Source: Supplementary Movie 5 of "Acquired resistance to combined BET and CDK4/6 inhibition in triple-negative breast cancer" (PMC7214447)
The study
The authors treat cultured triple-negative breast cancer cells with the BET inhibitor JQ1, the CDK4/6 inhibitor palbociclib, or both, and examine how the cells respond, including by live imaging.

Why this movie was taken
It belongs to a time-lapse series comparing cells given DMSO, JQ1, palbociclib or JQ1 + palbociclib; this one is the combination. The cells are human SUM159 cells expressing H2B-GFP (green, histone H2B, so chromatin and nuclei) and membrane-TdTomato (red, plasma membrane). Red brightness varies between cells. Single panel, 20X objective, wide-field microscope, 4 z-steps of 0.5 µm; how the z-steps were combined is not stated. One image every 10 min; the printed clock is hh:min after drug addition and runs from 16:30 to 36:50. Frames are repeated in the file, with about 123 distinct ones. No scale bar is visible in the frames supplied. According to the legend, an arrow marks the cell of interest.

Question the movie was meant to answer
How does a cell treated with both drugs behave through the cell cycle, and what happens to its chromatin, nucleus and outline over time?

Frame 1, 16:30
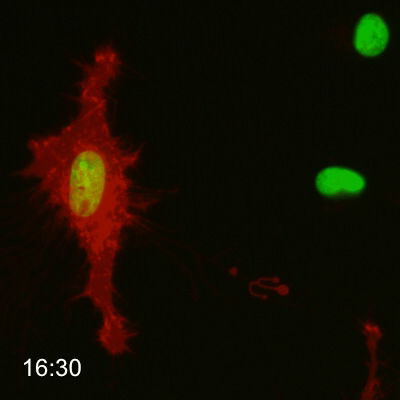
These are human SUM159 triple-negative breast cancer cells, 16.5 h into treatment with both drugs. Normally CDK4/6 phosphorylates RB, freeing E2F to switch on S-phase genes; palbociclib blocks that step. JQ1 displaces BET proteins such as BRD4 from acetylated chromatin, lowering transcription of many growth and cell-cycle genes. The movie asks whether a doubly treated cell can still replicate, enter mitosis and divide cleanly, with H2B-GFP reporting chromatin and membrane-TdTomato the cell outline.

The membrane-bright cell, probably the one of interest although no arrow is visible yet, is alive, adherent and in interphase. Its chromatin is decondensed within a single smooth, oval nucleus; H2B-poor patches are probably nucleoli, and one bright focus is probably compact chromatin. TdTomato overlying the nucleus is expected from membrane above and below it in wide-field. The cell is stretched between two long protrusions, and fine filopodia or retraction fibres fringe its edge, fitting this line's mesenchymal, migratory character. Thin membrane strands and beads beyond it may be remnants left by a moving cell.

Two neighbours with very faint membrane label also have intact interphase nuclei, one of them indented. H2B alone cannot separate G1, S and G2, so this frame does not show whether the drugs have arrested anything.

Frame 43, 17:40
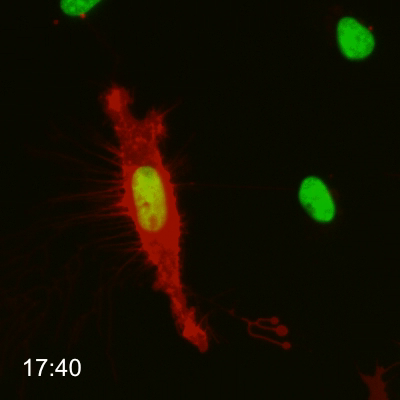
The doubly treated cell stays in interphase but keeps crawling: its nucleus remains smooth and oval with decondensed H2B-labelled chromatin, and the cell shows no mitotic rounding. It withdraws the long protrusion below its nucleus by 16:40, tries several short-lived lateral ones, and re-extends a tail there by 17:30. This turnover within ten minutes probably reflects cycles of actin-driven protrusion and actomyosin retraction, so adhesion and motility machinery still works under both drugs.

The whole field shifts around 17:00, so the membrane remnants are the reference. Against them, the nucleus jumps about two-thirds of its length toward the remaining protrusion by 17:00, leaving long fibres behind. It later slides partly back and sideways, mostly after 17:10, ending about a nuclear length from its start. The cell is then slender and bipolar, with fibres fanning from its trailing flank. They lie where the edge withdrew, favouring retraction fibres over filopodia.

The indented neighbour's nucleus turns and becomes more oval, so the dent was probably reversible deformation. Another nucleus, revealed near the leading protrusion, looks pinched at 17:10 but shows no condensed chromosomes, arguing against mitosis.

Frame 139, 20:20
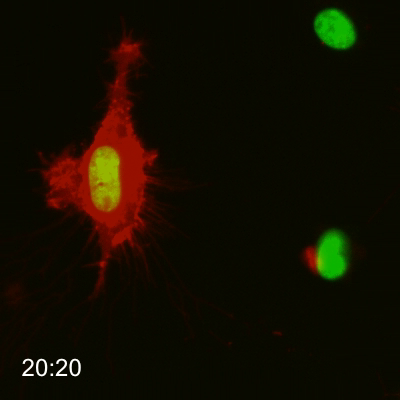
The doubly treated cell remains in interphase, its oval nucleus intact and its H2B-labelled chromatin mottled but uncondensed, while its outline keeps remodelling. It spreads several lobes by 18:00, narrows to a spindle by 19:00, then extends broad lamellae from both flanks by 19:20. By 20:20 one flank has largely withdrawn, leaving new retraction fibres, while ruffled membrane persists on the formerly trailing flank. Its net movement, about two-thirds of a nuclear length, is mostly toward that side, so front and rear have probably swapped; protrusion and contraction seem to compete without one stable front. This still cannot distinguish G1 arrest from slow cycling.

The two cells may touch briefly: at 19:30 a thin membrane thread runs from the treated cell's flank to the faintly labelled neighbour, and it is faint by 19:40. That neighbour also reaches the beaded membrane remnants. They are linked to it at 19:20, pulled out of shape at 19:50, and largely gone at 20:20, when TdTomato lies beside its nucleus. It probably gathered them, perhaps by engulfment, though surface attachment is possible. Its nuclear indentation has returned, so the earlier rounding was temporary; the blurred chromatin shows no clear mitotic figure.

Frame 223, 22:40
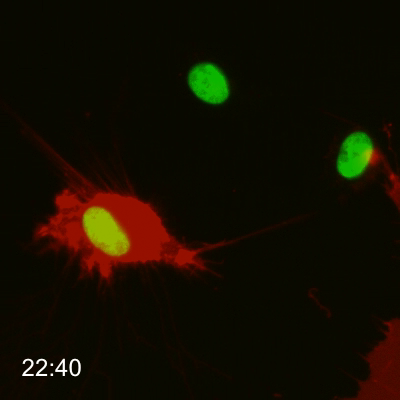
The bright doubly treated cell stays in interphase and repeatedly switches between spreading and contracting. It flattens into broad lamellae by 21:00, when membrane signal over the nucleus weakens, probably because the cell is thin there. It then draws into a spindle whose long axis, with the nucleus, swings obliquely by 22:10. By 22:40 the longest arm has collapsed, leaving retraction fibres, and the body is compact. Against the fixed membrane strands, which drift with the field, it gains little ground, consistent with protrusions competing without a lasting front.

Its H2B-poor patches, distinct until 22:10, are hard to see at 22:40. Thicker overlying membrane could mask them; without condensed chromosomes or full rounding, this is not evidence of mitotic entry.

The two faintly labelled neighbours travel several nuclear lengths, so the drugs have not blocked motility. The indented nucleus becomes oval again by 21:00, while its TdTomato patch travels alongside and changes sides, strengthening the case for gathered cargo, internal or surface-bound.

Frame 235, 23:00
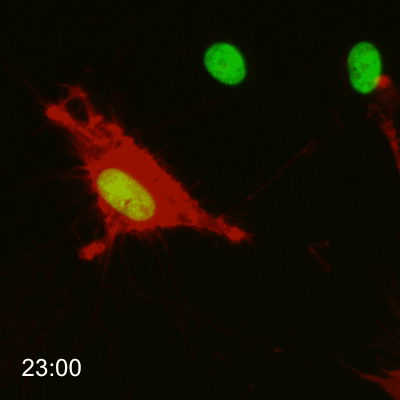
The doubly treated cell, still in interphase, re-polarises from its compact state into a stretched, three-armed shape. By 22:50 it pushes out a broad, ragged protrusion on the side where the long arm had collapsed, along the remaining retraction fibres. By 23:00 this has narrowed into a forked process, while the opposite arm stays extended and a short, bulb-tipped arm persists on a withdrawing flank. The fibres probably kept adhesive anchors that guided regrowth, though chance orientation would look the same. Judged against the membrane remnants, its nucleus moves less than half its length; the larger jump after 22:50 is field drift.

Its H2B-poor patches are visible again by 22:50, so masking or focus probably hid them earlier. Chromatin remains decondensed, strengthening the case against mitotic entry.

The cargo-associated neighbour travels about a nuclear length. Its TdTomato spot overlaps the nucleus at 22:50; at 23:00 signal beside it adjoins another membrane process, so cell contact is also possible.

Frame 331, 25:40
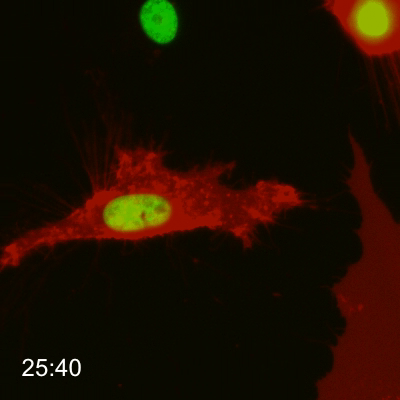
The doubly treated cell remains in interphase but now moves with more direction, and it meets another cell. It draws into a spindle by 23:20 and contracts to a compact body with fibres on most sides at 23:30, a shape it leaves within ten minutes. By 23:50 it sends out several lobes as the nucleus swings round with its new long axis. Against fixed debris, because the field drifts, the nucleus has shifted about its own length since 23:00, away from the flank trailing retraction fibres, mostly between 23:20 and 23:50.

Between 24:40 and 25:10 the nucleus advances toward an incoming, faintly membrane-labelled cell, and their edges meet or overlap. By 25:40 a gap separates them and the nucleus has moved partway back. This could be contact inhibition of locomotion, but one encounter cannot exclude routine retraction.

Its H2B-poor patches persist without chromosome condensation. Another membrane-bright cell, at the field's edge, is compact at 25:40, with straight retraction fibres and a round, blurred nucleus. It may be rounding for mitosis or merely contracting; no chromosomes are resolved.

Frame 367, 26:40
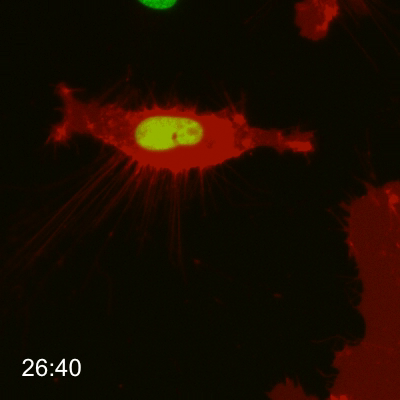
The doubly treated cell, still in interphase, approaches its neighbour a second time, falls back, then advances again at a slant. By 25:50 it sends a slender process almost to the neighbour's edge; by 26:00 this shortens and the nucleus retreats most of its length, leaving thin strands across the gap, probably tethers or retraction fibres. The nucleus stands nearly crosswise by 26:10. After 26:20 it moves more than its own length with debris steady, obliquely, partly past the neighbour and partly toward the neighbour's side. The cell sheds its last broad lobe between 26:30 and 26:40, leaving a fan of retraction fibres. The first retreat fits contact inhibition of locomotion, but the renewed movement toward the neighbour's side does not, and this cell also retracts without contact.

One H2B-poor mark now meets a notch in the nuclear outline, so it is probably an envelope fold, not a nucleolus as first suggested; chromatin remains uncondensed.

The compact cell at the field's edge shows an oval nucleus and ragged lamella at 26:10, so its earlier rounding was probably contraction, not mitosis.

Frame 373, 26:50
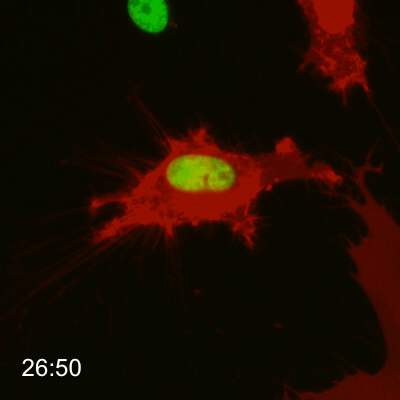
The doubly treated cell, still in interphase, spreads back over ground it had just left while its nucleus keeps moving toward the neighbour. After subtracting a downward field drift of about half a nuclear length, its nucleus moves a similar distance that way. Its far arm withdraws, leaving fibres out to its former tip. The previously trailing edge now advances over its own retraction fibres, with two processes aligned with the fan. That adds support to the idea that leftover adhesive anchors guide regrowth.

The opposite arm lengthens while the neighbour, whose nearby edge partly withdraws, sends a branched process toward it; only a narrow gap, perhaps crossed by faint strands, remains. This continued approach further weakens the contact-inhibition reading: any repulsion is brief, or the retractions were routine.

The nucleus loses its notch, but the H2B-poor mark still reaches its margin as a short line, consistent with a reversible envelope fold. TdTomato over the nucleus drops, probably because the spreading cell thins there, and chromatin stays uncondensed.

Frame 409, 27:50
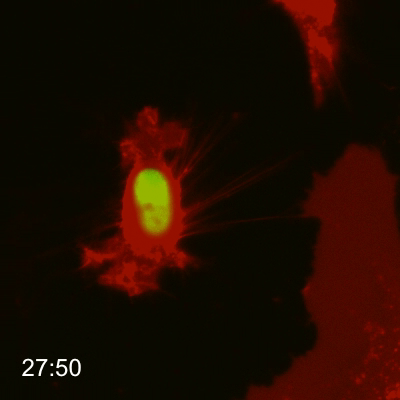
The doubly treated cell, still in interphase, touches its neighbour again and then jumps away, while its nucleus folds more deeply. By 27:00 it withdraws the arm facing the neighbour, and the neighbour's nearby edge recedes too. By 27:30 a new process bridges the gap. Within the next ten minutes that arm collapses and the nucleus moves most of its length away, after allowing for field drift, leaving fibres and one thin strand that still reaches the neighbour at 27:50. This restores some support for contact inhibition of locomotion, but the response is one-sided: the neighbour spreads a broad lamella after the retreat.

The nuclear notch returns at 27:20 as a waist between two unequal lobes, and at 27:30 the H2B-poor line runs into it, strengthening the fold interpretation. The waist is shallow by 27:50, when nucleus and cell have elongated across the contact direction. Cytoskeletal forces probably bend the envelope repeatedly at one compliant site. Uncondensed chromatin argues against mitosis.

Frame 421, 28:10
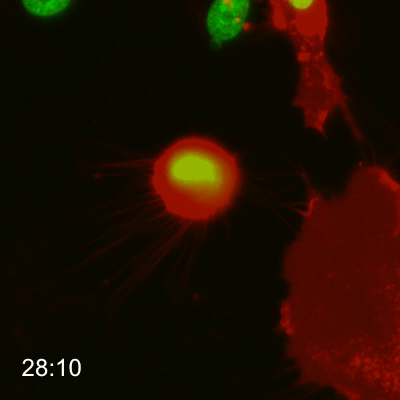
The doubly treated cell abruptly stops its cycle of spreading and re-polarising and rounds up, the first convincing candidate for mitotic entry in this movie. By 28:00 it has withdrawn most of its lobes while the nucleus turns crosswise. Ten minutes later it is nearly spherical, ringed by retraction fibres on several sides, unlike its earlier lopsided contractions. In mitosis, such rounding comes from adhesion disassembly, RhoA-driven cortical contraction and osmotic swelling, and the fibres keep the cell anchored and can guide the spindle.

The H2B signal is now a bright mass with a dimmer, blurred extension, and the H2B-poor marks are gone. This could be early chromatin condensation, or the two nuclear lobes lying at different heights in a thicker cell; no chromosomes or metaphase plate are resolved. Reversible contraction or early death remain possible, though there is no blebbing or fragmentation. If this is mitosis, the combination has not kept this cell from reaching it.

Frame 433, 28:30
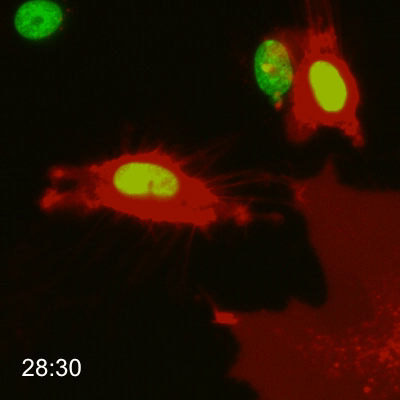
The doubly treated cell reverses its rounding without dividing, so the 28:10 event was probably whole-cell contraction and my mitotic-entry reading was wrong. By 28:20 it has respread with one nucleus, still bilobed, notched and uncondensed; ten minutes is too short for a normal mitosis, and there is no second daughter. The blurred H2B extension was probably the other lobe, out of focus in the thicker cell. Rapid respreading also argues against early death, and the surviving retraction fibres probably supplied anchors for it.

By 28:20 an arm reaches the large neighbour's edge. By 28:30 that arm and another lobe have withdrawn, leaving fibres across the gap, and the nucleus has moved over half its length away. This again fits contact inhibition of locomotion, while the neighbour spreads elsewhere.

The notch has narrowed to an H2B-poor cleft at the margin, as a closing fold would. A nearby faintly labelled nucleus carries a small H2B-positive bud, either a nuclear bleb or an adjacent micronucleus.

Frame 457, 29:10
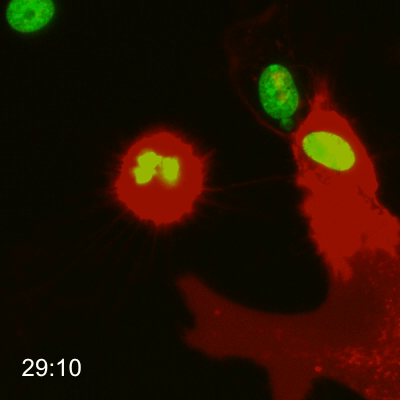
The doubly treated cell rounds up again, and this time its chromatin changes too, so mitotic entry is now the best reading. At 28:40 it is still stretched toward its neighbour, with a bilobed nucleus. By 28:50 it is drawing in its arms, and by 29:00 it is nearly spherical, with retraction fibres around it and strands still reaching a neighbour. At 29:10 the smooth nuclear outline is gone: H2B fills dense, irregular clumps, two close together and one set apart, probably joined by a thin bridge. This suggests condensed chromosomes after nuclear envelope breakdown, as in prometaphase, but with an unusually clustered arrangement and no metaphase plate.

Apoptotic nuclear fragmentation could look similar, though the cell shows no shrinkage or blebbing. If mitosis is confirmed, the combination has not blocked this cell's entry; what let it past CDK4/6 inhibition is not shown.

The faintly labelled neighbour's H2B-positive bud travels with its nucleus, favouring a bleb or micronucleus of the same cell.

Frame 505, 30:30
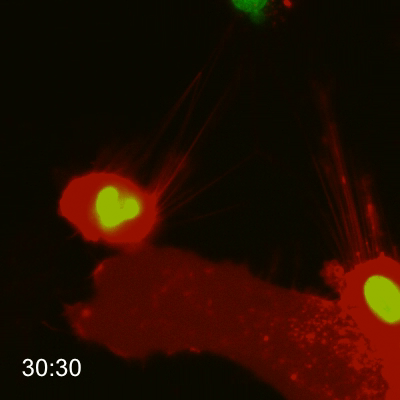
The doubly treated cell aligns and segregates its chromosomes slowly, then appears to fail to split in two. The H2B clumps gather into one mass by 29:20 and a ragged bar by 29:30, as kinetochore microtubules congress chromosomes to a metaphase plate, so this is mitosis, not apoptotic fragmentation. A dim, blurred H2B-positive body sits off the bar at 29:30 and 29:40. By 29:50 it is gone and a bright prong marks that side of the plate, so some chromosomes were probably aligning late or lay out of focus.

The mass is two-lobed at 30:00, probably early anaphase, and two chromatin plates stand apart at 30:10, with no H2B above background between them. That is 60–70 min after rounding, against 20–30 min in the paper's DMSO cell. The cell elongates, but its waist narrows only about 15%. By 30:20 this shallow furrow persists while the spacing between the plates has halved, more than tilt alone explains because the outline shortens less than a tenth. By 30:30 the furrow is gone and one outline holds a heart-shaped H2B mass. The furrow has probably regressed, leaving one tetraploid, binucleate or lobed cell, though stacked daughters could look alike. Why cytokinesis fails is not shown.

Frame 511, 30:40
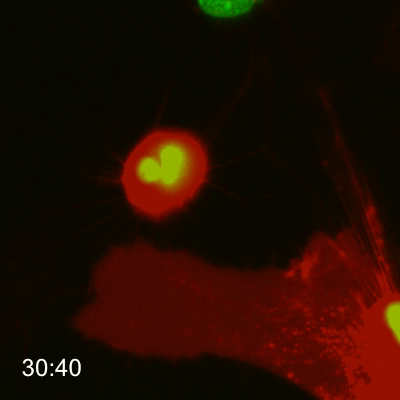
The doubly treated cell remains undivided ten minutes after its furrow regressed, which strengthens the case for failed cytokinesis. One nearly round outline, with no furrow or midbody visible, now encloses two H2B masses, one small and round, the other larger and elongated, touching at one side. The smaller one has changed sides, so the chromatin or the whole cell has turned. The chromatin sets have probably stayed together in shared cytoplasm, although stacked daughters are still not excluded. Their unequal size more likely reflects tilt or overlap than uneven segregation, because the anaphase plates differed in projected area by only about 5–15%. Because the H2B signal is saturated and focus has softened, their smooth edges cannot show whether nuclear envelopes are re-forming around decondensing chromatin.

The cell also pulls off the neighbour's edge and moves more than half its diameter toward its former retraction fibres, leaving fresh fibres behind, well beyond the small field drift. Tension along these anchors and cortical contraction probably shifted the weakly attached cell. The neighbour, meanwhile, extends a ruffled lamella near its nucleus, on the side facing the open space.

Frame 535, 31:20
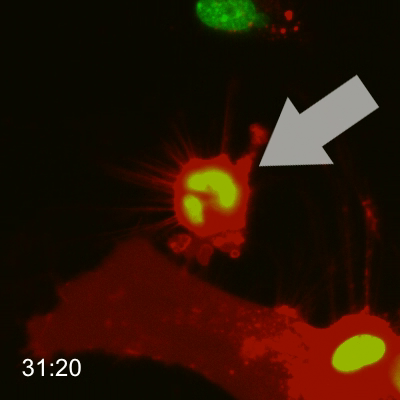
The arrowed cell, now confirmed as the one of interest, is leaving mitosis undivided. When it flattens at 30:50 and again at 31:10, its two H2B masses show smooth margins and mottled interiors, so the chromatin is probably decondensing inside re-formed nuclear envelopes. This makes stacked daughters less likely: one outline still holds a larger lobed nucleus and a smaller one, with no furrow. The pair looks binucleate, probably tetraploid, although a hidden link between the nuclei and unequal segregation remain possible.

The cell's attempts to spread do not hold. It throws out ragged lamellae by 30:50, is round at 31:00, bristles with short protrusions at 31:10, then contracts and shifts about half its diameter, leaving long retraction fibres behind. Rings of membrane beside the neighbour at 31:20 are probably blebs, from a contracting cortex, though ruffles or early apoptosis could look alike. The larger nucleus is now C-shaped, but it has not fragmented, so death is not established.

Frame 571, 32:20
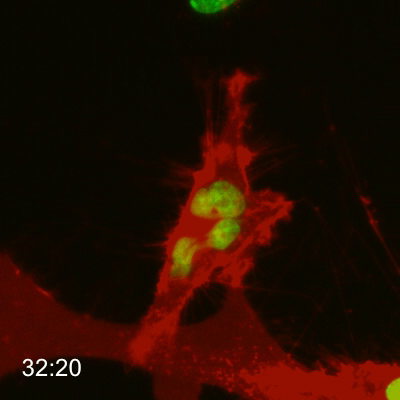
The arrowed cell has returned to interphase undivided, with one cytoplasm carrying a badly misshapen, multilobed set of nuclei. Once it flattens at 31:30, four smooth, mottled H2B-labelled bodies appear inside a single outline with no furrow, correcting my simple two-nucleus reading; the C shape at 31:20 was probably several lobes blurred together in a thick cell. One pair stays closely apposed and by 32:20 looks like a single notched nucleus. The other pair moves apart but remains joined by a thin H2B-positive strand, with the lobes drawn out toward it. These could be two lobed nuclei, one from each anaphase set, or the strand could be a chromatin bridge from incomplete segregation that was hidden at 30:10. Cytoskeletal pulling probably stretches it.

The cell also regains its motility: it spreads onto the neighbour by 31:40, withdraws by 31:50 leaving many retraction fibres, then reaches back and elongates. This recovery makes early apoptosis unlikely, so the membrane rings at 31:20 were probably transient blebs or ruffles.

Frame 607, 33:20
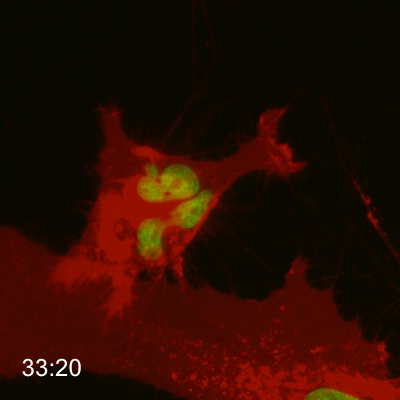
The arrowed cell stays in interphase and undivided, and its nuclei now sort into two groups, favouring a binucleate cell with both nuclei malformed. The notched nucleus and the strand-linked pair touch at 32:30, then separate by 32:40 with no visible H2B link, as expected if each group came from one anaphase set. The strand survives repeated changes in cell shape, so it more likely joins two lobes of one nucleus than forms an unresolved anaphase bridge, though this remains a guess. A small H2B-positive bud beside the notched nucleus, clear from 32:40, is probably a bleb or attached micronucleus.

The nuclei advance toward the long arm until 33:00, then retreat as it collapses into long fibres. By 33:10 one linked lobe tapers along a contracting edge, probably squeezed there by the cytoskeleton. The cell ends broad and multi-armed, spread over the neighbour, which meanwhile fills its own gaps with lamella. Decondensed chromatin and active motility argue against death so far.

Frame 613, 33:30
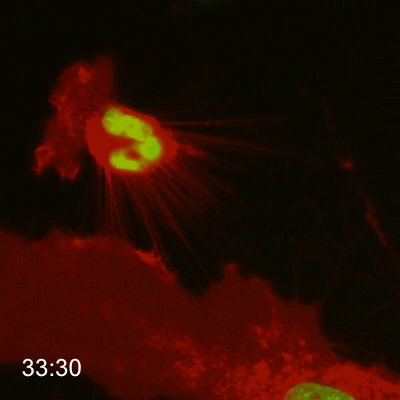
The arrowed cell snaps off its neighbour and pulls itself together behind a single leading edge, still undivided. Within ten minutes it loses its arms and the part lying over the neighbour, and the nuclei move nearly the width of their cluster, far more than the field drift. Fibres fan back over the vacated ground to a small tuft of membrane at the neighbour's edge, while a ruffled lamella spreads on the opposite side. Failed rear adhesions and actomyosin contraction probably drove the recoil. Contact inhibition of locomotion could have triggered it, though simple tension release would look similar.

The contraction packs the nuclei together: an elongated body, probably the notched nucleus turned or compressed, abuts the linked pair, whose lobes curve around an H2B-poor gap. Their connection survives this strong deformation, favouring one lobed nucleus. H2B brightens, but the smooth lobes suggest thickness and overlap in wide-field rather than condensation, so neither renewed mitosis nor apoptosis is indicated. The bud is no longer distinguishable.

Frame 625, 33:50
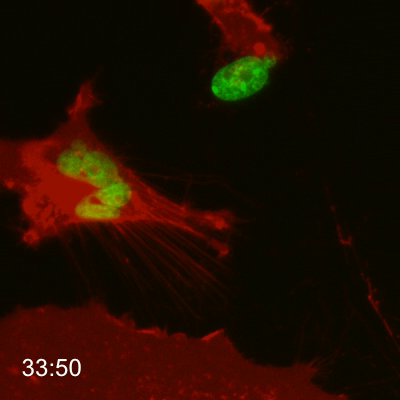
The arrowed cell respreads behind the front it set up after recoiling, and its two malformed nuclei come along undivided. By 33:40 it has thinned and pushed its lamella past the field's edge. By 33:50, after correcting for a large downward field drift, the nuclei have moved most of their cluster's width toward that front, away from the large neighbour. The rear also regrows, as a knobbly process that follows the retraction fibres and splits into two tips, so the polarity is incomplete.

With the cell flatter, the nuclei are smooth and mottled again, confirming that the H2B brightening at 33:30 came from thickness. The notched nucleus again shows two lobes and a small bud. The linked lobes hold their V shape around an H2B-poor gap, further supporting a single lobed nucleus.

A faintly labelled cell, brought into view mainly by drift, also carries a nuclear bud, so it is probably the budded neighbour seen earlier.

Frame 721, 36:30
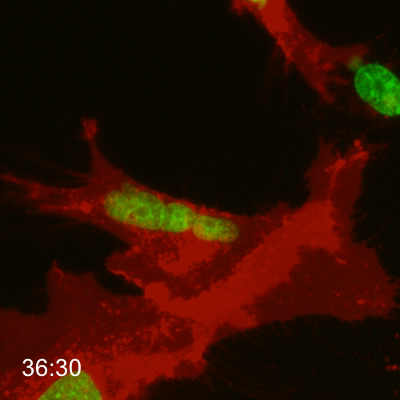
The arrowed cell abandons the front it set up after recoiling, reverses and returns to its neighbour, staying undivided about six hours after its furrow regressed. Its nuclei keep retreating until they partly leave view by 34:40, while the neighbour extends a lamella across the vacated retraction fibres and meets the cell's tail. After 35:10 the nuclei come back, fastest after 35:30, travelling more than the cluster's length. By 36:30 bright TdTomato bands probably mark where the two cells' lamellae overlap, since stacked membranes add signal in wide-field. Approach after contact weakens my contact-inhibition reading again; protrusions trailing on the opposite side suggest that the former front became the rear.

The malformed nuclei line up along the elongated cell. The linked pair closes its V by 34:10, then opens into a chain with a narrow waist, the end lobe itself perhaps notched, probably because cytoskeletal forces deform one compliant nucleus. The notched nucleus keeps its bud. Mottled, uncondensed chromatin and active spreading show neither renewed mitosis nor death.

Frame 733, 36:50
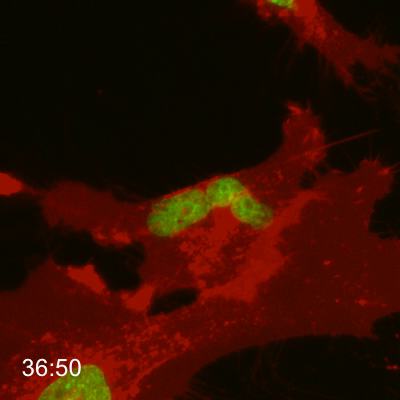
The arrowed cell ends the movie alive, in interphase and still undivided, about 6 h 20 min after its furrow regressed. Its malformed nuclei now bend around its centre: the straight chain becomes an arc with the middle lobe at its crest, bending both at the linked pair's compliant waist and where the notched nucleus abuts it. A TdTomato-rich patch of probable internal membranes lies in the hollow. In many cells, Golgi and recycling endosomes gather around the centrosome, so these organelles may help mould the nuclei, although overlying surface membrane could add signal. The bud is no longer distinguishable, probably hidden by rotation.

By 36:40 the cell exchanges its free-side arm for a ruffled lamella, then by 36:50 withdraws that and sends a broad arm alongside the neighbour. Their overlap narrows but contact persists, so contact inhibition remains unproven.

This cell reached mitosis about 29 h into treatment, delayed relative to the DMSO cell once rounded, and segregated chromosomes but failed cytokinesis. Whether it overcame the expected G1 block, or had passed that point before the drugs took hold, is not visible. One cell cannot show that the combination caused the failure.

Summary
CDK4/6 inhibition should hold RB active before S phase, while BET inhibition should lower growth-gene transcription. Even so, this doubly treated SUM159 cell stayed motile and eventually entered mitosis. From 16:30 to 28:40 it remained in interphase, with decondensed H2B-labelled chromatin, while it spread, retracted and re-polarised; an H2B-poor mark present from the start met a recurring nuclear notch from about 26:40. A brief rounding at 28:10 reversed by 28:20. It rounded again by 29:00, showed clumped, condensed chromatin at 29:10 and formed a ragged plate by 29:30, with a dim H2B body off the plate until 29:40. Two chromatin masses stood apart at 30:10, 60–70 min after rounding. A shallow furrow, narrowing the waist only about 15%, was gone by 30:30, and the chromatin sets had begun to come back together by 30:20, so cytokinesis probably failed. From 30:50 to 31:30 the cell flattened again, and the chromatin decondensed into several smooth lobes within one outline. These sorted into two malformed groups, probably two nuclei. At 36:50 the cell was alive, motile, in interphase and still undivided.

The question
The movie answers this partly. It shows the sequence clearly: long interphase, mitotic entry, chromosome alignment and segregation, apparent furrow regression, then a multilobed, probably binucleate cell that survives for over six hours (28:30, 29:10–30:30, 32:20 and 36:50). The legend calls this a block in mitotic progression with formation of multinuclei. The frames fit delay and failed completion better than a complete block: the paper's DMSO cell goes from rounding to separated chromatin in 20–30 min and makes two spread daughters, while this cell takes two to three times longer and makes none. The other combination movie shows a rounded phase of about 3.5 h ending in one multilobed cell, so severity varies. The defect is not unique to the combination: the JQ1 movie of cytokinesis failure also shows 70–80 min of rounding and one lobed cell, and the other JQ1 movie and the palbociclib movie show malformed daughter nuclei. These are selected cells, so they give no frequencies and no proof that the combination is worse. The furrow stage is less certain, because rounding, saturation and ten-minute sampling hide detail; the single outline from 31:30 onward is the stronger evidence. DNA content, whether S phase occurred under drug and why cytokinesis failed are not shown.

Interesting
The post-mitotic lobes at 32:20 are joined by a thin H2B-positive strand, which persists to 33:20 and later becomes a bending waist. It could be a constriction within one nucleus (my moderate preference) or a chromatin bridge from faulty segregation. The dim body off the plate at 29:30–29:40 hints at late alignment, which could feed the buds and lobes; confidence is low. In other cells, those that enter mitosis after a long CDK4/6-inhibitor arrest can missegregate chromosomes, but that was seen after drug release [PMC8922273]. Lamin, BAF and RPA staining, with confocal stacks through anaphase, would help separate these.

The nucleus folded before mitosis, from 26:40 and deeply at 28:30. Envelope softening, perhaps through altered chromatin or lamins, could contribute, but contraction alone might explain it; confidence is low. Score folding across all four treatments, measure lamin A/C and nuclear stiffness, and inhibit myosin.

The cell often regrew along its own retraction fibres (23:00, 26:50, 33:50). In other cultured cells, retraction fibres guide respreading after mitosis and act as a memory of interphase shape [PMC7614879]; here leftover adhesions may do the same during interphase crawling. Confidence is moderate for the alignment and low for causation. Live paxillin imaging, laser cutting of fibres and comparison with randomised protrusion angles would test it.

